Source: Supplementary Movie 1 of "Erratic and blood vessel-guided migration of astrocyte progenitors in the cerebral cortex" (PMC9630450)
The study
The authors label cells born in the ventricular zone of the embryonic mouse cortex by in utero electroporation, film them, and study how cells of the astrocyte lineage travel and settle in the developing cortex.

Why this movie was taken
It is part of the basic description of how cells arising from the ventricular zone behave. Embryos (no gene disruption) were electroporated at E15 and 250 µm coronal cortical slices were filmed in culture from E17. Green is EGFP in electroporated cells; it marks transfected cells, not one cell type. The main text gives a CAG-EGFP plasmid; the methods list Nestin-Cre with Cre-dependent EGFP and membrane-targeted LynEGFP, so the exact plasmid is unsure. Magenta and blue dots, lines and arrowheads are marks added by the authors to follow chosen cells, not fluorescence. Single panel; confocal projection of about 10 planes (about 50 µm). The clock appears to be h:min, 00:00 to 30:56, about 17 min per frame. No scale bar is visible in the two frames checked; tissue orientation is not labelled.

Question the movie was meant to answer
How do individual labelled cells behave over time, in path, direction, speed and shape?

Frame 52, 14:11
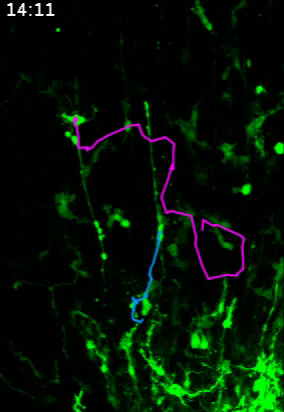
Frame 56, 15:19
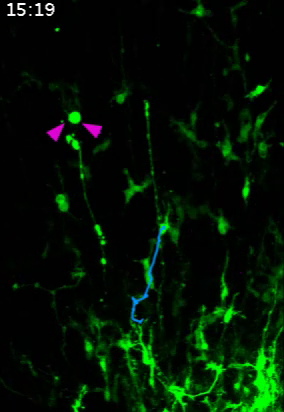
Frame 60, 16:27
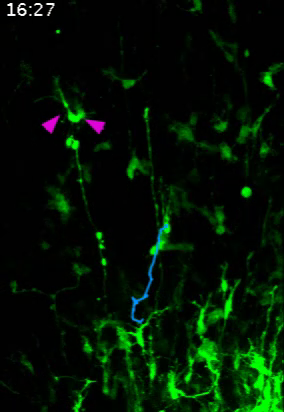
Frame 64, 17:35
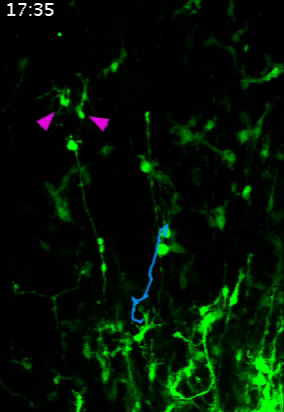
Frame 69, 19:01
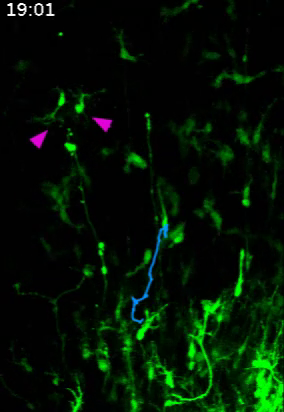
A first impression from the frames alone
A cell that climbs a radial track like a migrating neuron then divides on that track. Frames: the cell grows a forked piaward process by 14:45, climbs by 15:19, withdraws its processes, is spherical at 17:35 and resolves into two bodies at 18:09. Known: classic fibre-guided neurons are postmitotic, whereas intermediate progenitors and glial progenitors can divide away from the ventricle. Inference: track-aligned shape does not separate postmitotic neurons from cycling cells here. That bears directly on using path as a lineage readout. An overlapping dim cell prevents complete certainty.

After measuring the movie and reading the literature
Wandering glial-type cell pauses on track, divides
One labelled cell that climbs a radial path for about two hours very probably divides there, but it probably wandered in sideways first and its daughters do not keep climbing, so it looks like the dividing astrocyte progenitors the paper already describes rather than a dividing neuron.

What could not be tested comes first: there is no nuclear marker, z-stack, vessel label or lineage stain, and I did not track neurons in Movie 2 as a negative control. The claim covers one cell.

That cell very probably divides. Below the blue-marked radial cell, a bright cell with a forked upward process climbs almost straight toward the pia in frames 52-60 (57 px, straightness 0.94). It rounds up, stretches across the track at frame 65, is notched at 66, and by 68 is two bodies of nearly equal signal, 10,638 and 9,539. The first reader's worry was an overlapping dim cell. Its signal leaves the lateral position by frame 65 and appears above, where it remains as a third body, while the follower's own box changes little. Signal falls 24% across the split, as it does in the author-arrowed split of Movie 4. Clipping and a small rise at frames 63-64 leave room for doubt, and rounding alone proves nothing: two other cells round up without a visible split.

The interpretation is only partly right. 'Like a migrating neuron' describes two hours. Followed back, the cell probably came in sideways and rounded the fibre base before turning up, though frames 44-50 are obscured. Followed forward, one daughter runs down and left; the other moves 23 px up beside the track, then turns back and wanders, though it overlaps the dim cell from frame 69. The blue-marked cell keeps a net heading of 3 degrees over frames 33-97, but even it paused in frames 53-69. The follower's whole path fits erratic migration better than neuronal migration.

The paper already says erratic cells divide while migrating and that their daughters do the same, with Olig2-positive daughters in Fig. 2 and a photoconverted case in Supplementary Fig. 1. Progenitors also switch between erratic and vessel-guided movement. Movie 4 shows an astrocyte-lineage-labelled cell climbing a vessel and splitting, arrows on both daughters; the printed figure ends earlier. Movie 5 has a second, probable case. That is two cells in three movies, enough to show the event is not strange here, not to give a frequency.

The caution that a short radial segment cannot identify a postmitotic neuron is fair, but it is implied by the overlapping direction distributions and by Ki67-positive translocating radial glia in fixed tissue. It does not undo the whole-path classification, which matched fate after photoconversion. Whether the track is a fibre or a vessel, and whether the cell is an oligodendrocyte precursor or intermediate progenitor, remain open.

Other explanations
1. Superposition, a second cell separating from under the first, about 0.12. For: projection of about 50 um, dim cell overlaps frames 59-65, clipping. Against: dim cell's signal moves to the upper box and it persists as a third body; halves are nearly equal. 2. Neurogenic intermediate progenitor or basal radial glia, about 0.1. For: such cells divide away from the ventricle (established). Against: daughters do not settle into radial travel, position above the dense band; no Tbr2 stain. 3. Oligodendrocyte precursor, about 0.1: authors call the two strikingly similar; not separable here. 4. A postmitotic radially migrating neuron dividing, under 0.02.

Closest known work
PMC9630450 (source, opened) is nearest: same slice, division during erratic migration, and Movie 4 shows a track-guided elongated cell splitting. Left as new: only one unmarked example, on a track of unknown kind. PMC8055813 (opened, passages): at E17.5, 79% of radial glia translocating to the cortical plate express MKI67; cycling radially shaped glial precursors, fixed tissue, not live. PMC6814723 (opened, passages): astrocyte precursors colonise cortex in a non-ordered manner and proliferate locally; clonal, not live. PMC4529158, PMC7467727 (search results only): basal radial glia; different cell type.

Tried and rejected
Drift, repeated frames and merging of the dim cell as the source of a false split. Rounding as proof of mitosis: rejected, 2 cells round without a visible split. My first claim that the author-marked division gives the same measured signature: withdrawn, only one daughter passed threshold. My first claim that neither daughter goes up: narrowed, the right one does for 23 px. A second rounding cell above (frames 64-66; two bodies 72-75, merged again 76-77) is not counted.

